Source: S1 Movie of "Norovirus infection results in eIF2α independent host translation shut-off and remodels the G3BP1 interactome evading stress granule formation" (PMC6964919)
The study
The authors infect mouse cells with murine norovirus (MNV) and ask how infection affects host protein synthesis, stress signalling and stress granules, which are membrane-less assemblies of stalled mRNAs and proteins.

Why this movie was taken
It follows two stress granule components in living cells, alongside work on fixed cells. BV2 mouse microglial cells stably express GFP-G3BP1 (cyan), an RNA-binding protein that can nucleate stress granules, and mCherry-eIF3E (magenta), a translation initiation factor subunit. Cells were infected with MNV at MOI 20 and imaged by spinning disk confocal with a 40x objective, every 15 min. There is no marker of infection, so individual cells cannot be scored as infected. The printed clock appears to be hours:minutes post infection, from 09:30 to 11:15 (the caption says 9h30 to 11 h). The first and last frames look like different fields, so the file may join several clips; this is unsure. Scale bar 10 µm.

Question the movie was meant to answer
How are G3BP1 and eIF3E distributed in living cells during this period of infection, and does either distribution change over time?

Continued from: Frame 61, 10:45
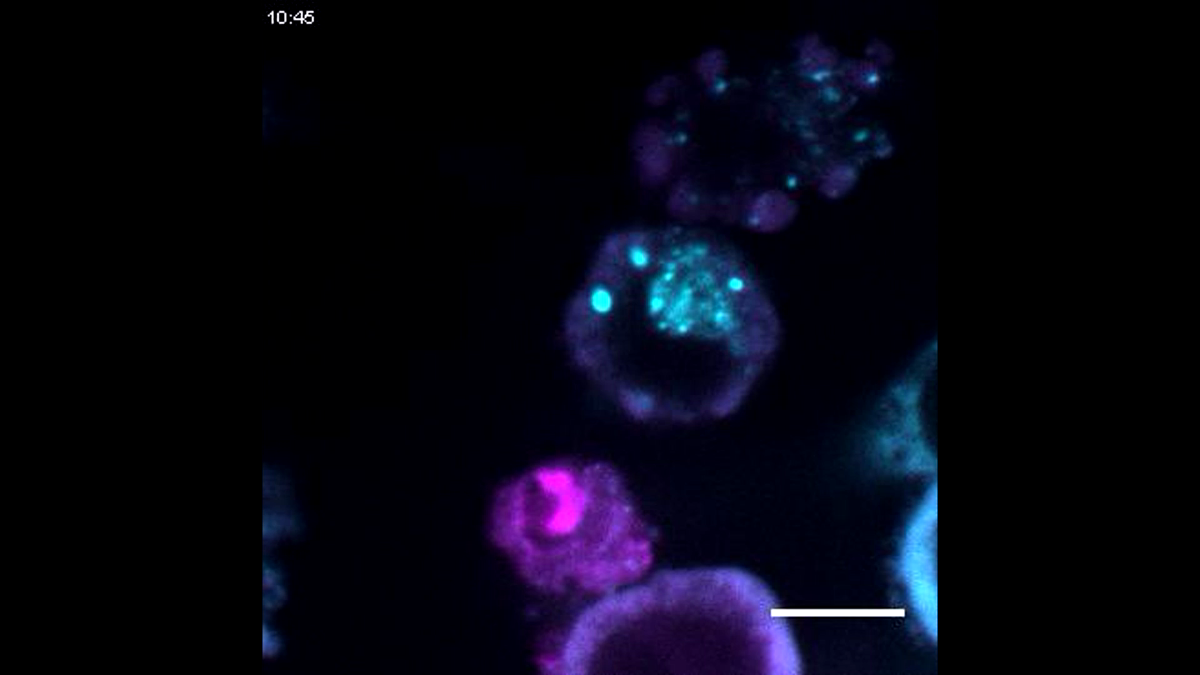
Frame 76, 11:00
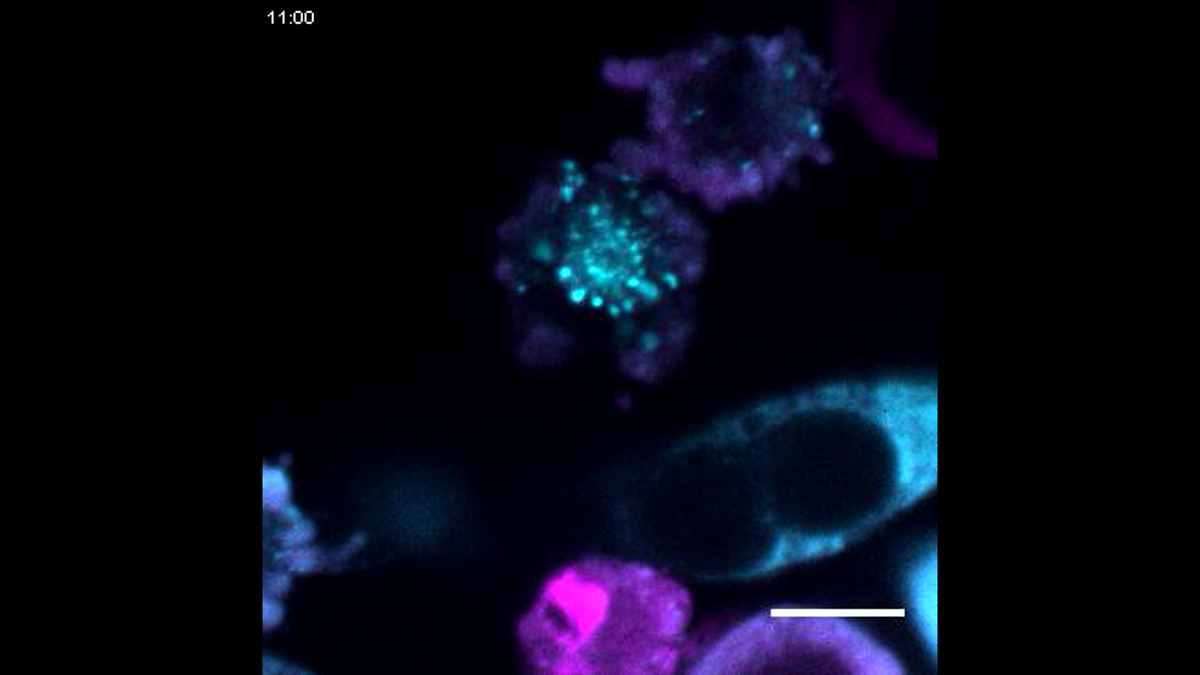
The granular cell now appears to be entering the same death programme as its neighbour, about 15 minutes behind it. Its smooth rim has broken into lobes and blebs, which suggests that actomyosin contraction is tearing the cortex from the membrane. Identity rests on position and the G3BP1 mass.

The mass has loosened modestly, from about 7 to between 8 and 9 µm in its longest span, into many round puncta around a fine core. The large separate foci are gone, with smaller ones near the mass and rim. They may have split, been dragged inward or left focus; 15-minute gaps cannot say which. G3BP1 stays condensed, and eIF3E remains faint and diffuse in the blebs without visible enrichment at the puncta. This separation preceded visible blebbing, so blebbing did not cause it, although earlier, silent steps of apoptosis such as caspase activation could still contribute.

The neighbour that blebbed first has drawn in to a rounder outline, from about 23 to 17 µm long with little change in sectional area, and has fewer, mostly dimmer G3BP1 foci. A spread cell now in view keeps G3BP1 diffuse around two large compartments, nuclei or vacuoles.

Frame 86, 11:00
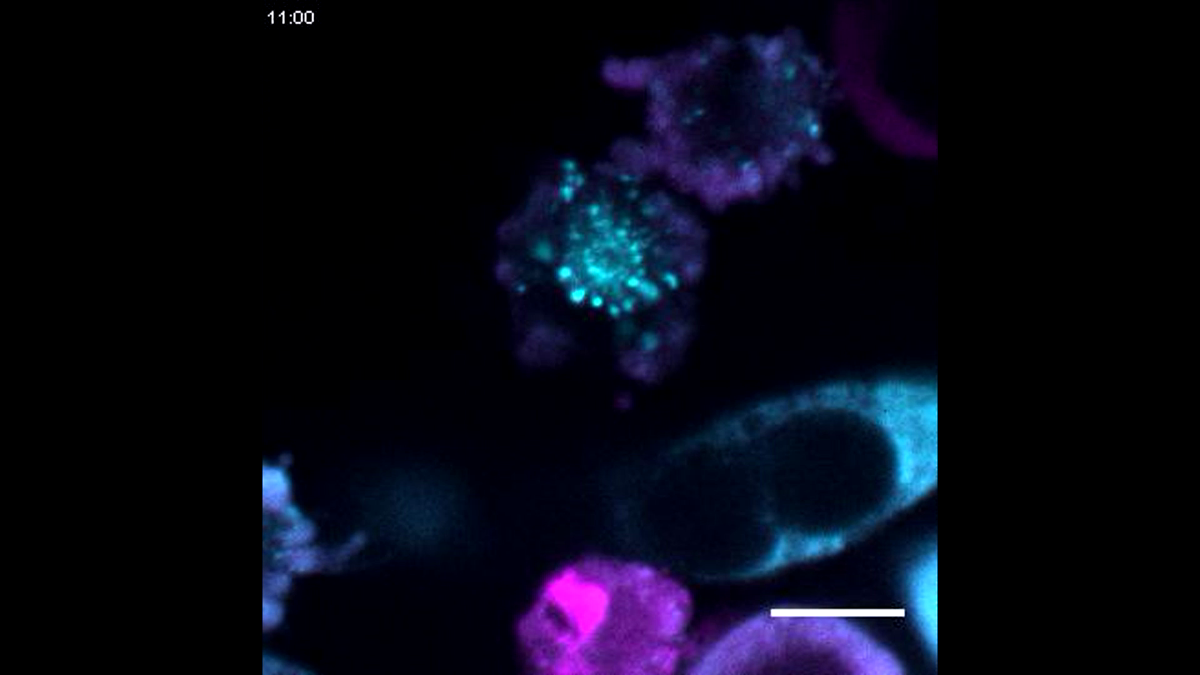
The cells show no new behaviour here: the clock still reads 11:00, and the blebs, the loosened G3BP1 mass and the diffuse eIF3E are all unchanged, so this is the same time point held on screen. Living blebs typically swell and retract within a minute or so, so their stillness does not mean that the cell has stopped moving.

The held view does offer a comparison. A third cell, only partly in view at the edge of the field, has a lobed, finger-like surface and is probably blebbing or retracting. It holds both reporters without bright G3BP1 foci in the visible part. If it is dying too, blebbing does not always come with strong G3BP1 condensation, though most of that cell is hidden.

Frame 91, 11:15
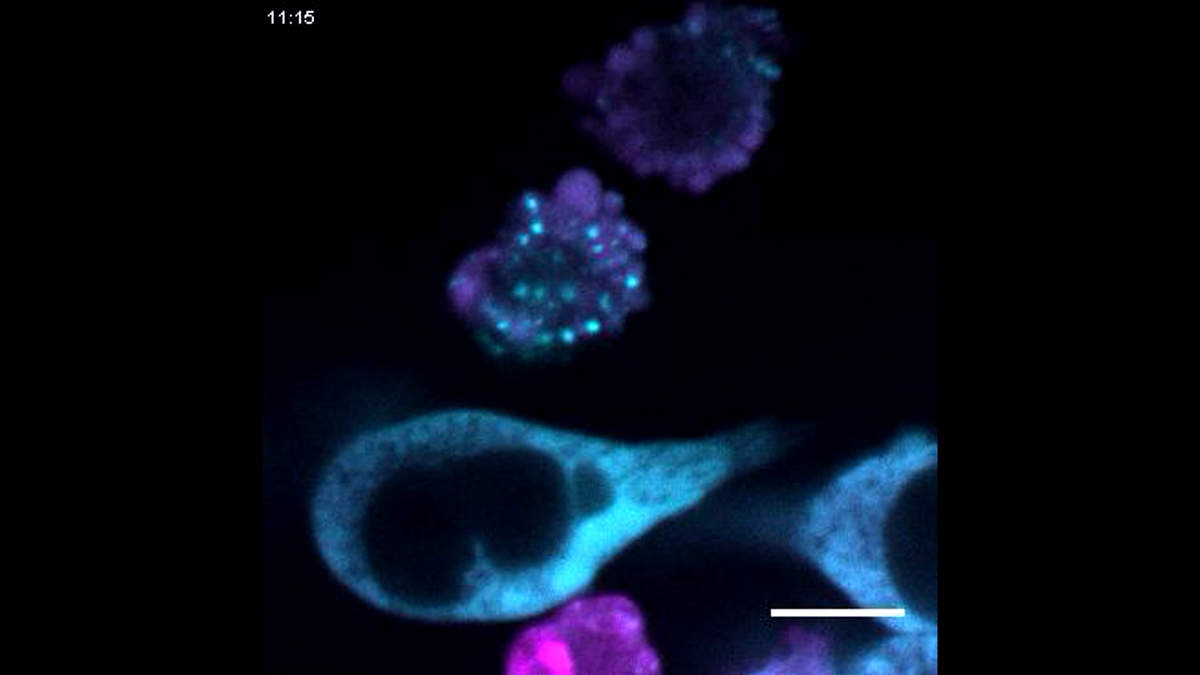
The granular cell has gone further into probable apoptosis: it has shrunk from roughly 17 to 15 µm across and carries rounder blebs, one over 3 µm wide. Its perinuclear G3BP1 mass is no longer visible as a unit. Scattered puncta remain, many near the rim and bleb bases, with dimmer ones inside. Contraction may have broken up whatever scaffold held the mass, or the core may lie out of focus. Either way, G3BP1 stays condensed.

eIF3E is now brighter in the blebs, probably because the cytoplasm is more concentrated or better focused, yet most G3BP1 puncta still show no clear eIF3E enrichment. This weakens faint mCherry as the explanation, although a few pale puncta may hold both.

The first cell to bleb has separated from it and retains only sparse G3BP1 foci. Nearby spread cells still keep G3BP1 diffuse. One, possibly the 11:00 cell, has a deeply cleft compartment, so my "two compartments" may have been a single bilobed nucleus.

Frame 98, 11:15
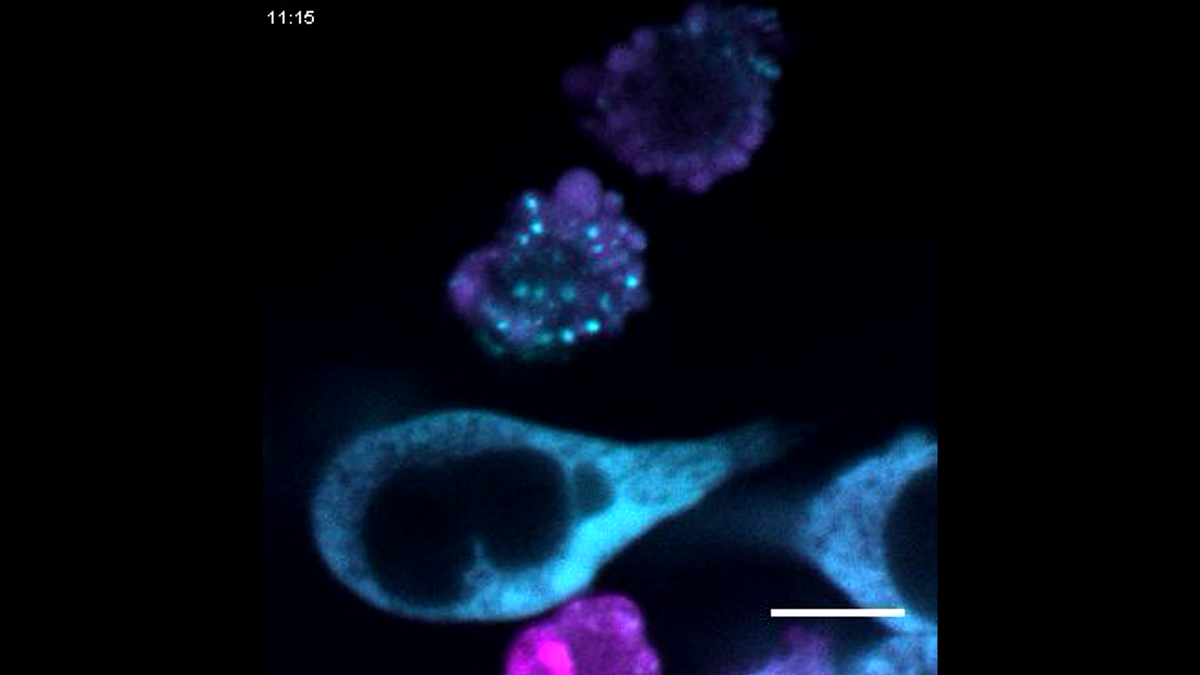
The cells show no new behaviour here: the clock still reads 11:15, and the blebs, G3BP1 puncta and diffuse eIF3E are all unchanged, so this is the same time point held on screen.

The held view does bear on the overexpression worry raised at 09:45. The spread cell with the cleft compartment has far brighter cytoplasmic GFP-G3BP1 than the blebbing cells, yet it forms no granules. A high reporter level alone therefore does not condense G3BP1 here, so the granular cell probably has an additional trigger. Its total G3BP1 cannot be judged from one plane, however.

From about 10:00 to 11:15, what is probably one cell kept G3BP1 condensed, first largely beside the nucleus and then as scattered puncta during blebbing, while eIF3E stayed mostly dispersed. That fits a G3BP1 assembly unlike a conventional stress granule, possibly virus-driven, but without an infection marker or uninfected control the movie cannot establish the cause.

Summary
G3BP1 binds RNA and can condense when mRNAs leave ribosomes; eIF3E serves translation initiation and, in other stressed cells, its eIF3 complex usually joins stress granules. At 09:30 both reporters are mostly diffuse, but one cell already has a loose G3BP1 patch beside its nucleus. At 09:45 a spindle-shaped cell holds many G3BP1 foci plus a perinuclear mesh in eIF3E-containing cytoplasm; it may be the cell seen later. From 10:00 to 11:15, what is probably one cell can be followed. At 10:00 it has a dense granular G3BP1 mass against the nucleus plus compact peripheral foci; by 10:30 the mass is rounder, still about 7 µm across, and fewer foci are in view. A neighbour blebs at 10:45 and the granular cell at 11:00, probably through apoptosis, as its mass loosens. At 11:15 it has shrunk and G3BP1 persists as scattered puncta, while eIF3E fills cytoplasm and blebs. Most other cells keep both proteins diffuse. In other work MNV draws G3BP1 to its replication sites without redistributing eIF3 [PMC6581855], which would explain the perinuclear mass, but this movie has no viral marker to show it.

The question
Partly answered. In some cells G3BP1 is concentrated in foci or a perinuclear mass, while eIF3E stays mostly dispersed and is weaker inside the mass than in nearby cytoplasm (09:45, 10:00, 10:30). G3BP1 distribution changes in the probable single cell, from mass plus foci to scattered puncta (10:30, 11:00, 11:15); eIF3E shows no comparable condensation, although a few small, pale foci hold both. The onset of G3BP1 condensation is not captured: the spindle-shaped cell is already granular at 09:45, and no 09:30 cell can be securely matched to it. Few cells, one focal plane, a merged view, and no infection marker or uninfected control mean that the movie cannot attribute the change to MNV.

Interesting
The G3BP1 mass breaks up as the cell blebs (11:00, 11:15). Contraction or caspases may dismantle its scaffold, or it may leave focus. The timing is fairly clear, the cause uncertain. Z-stacks with a viral replicase label and a caspase reporter, with and without caspase or ROCK inhibitors, would test this.

Condensation is cell-specific: at 11:15 a spread cell with bright GFP-G3BP1 stays diffuse beside granular, blebbing cells. Reporter level alone probably does not trigger condensation; infection stage or dying might. The peripheral foci could also differ in origin from the mass: in feline calicivirus infection, signals from infected cells induce G3BP1 granules lacking eIF3 in bystanders [PMC8976915]. I am moderately confident about the cell specificity, not the trigger. Tracking cells from early infection, then staining the same cells for viral protein and phosphorylated eIF2α, would separate these.

One probably dying cell shows intense mCherry with little GFP, in a ring-like lobe at 10:30 and a compact crescent at 10:45. Acidic compartments could quench GFP while mCherry survives, or the cell may express little GFP-G3BP1. This is a guess; a lysosome dye, a pH-neutralising treatment and immunostaining of both proteins would distinguish them.

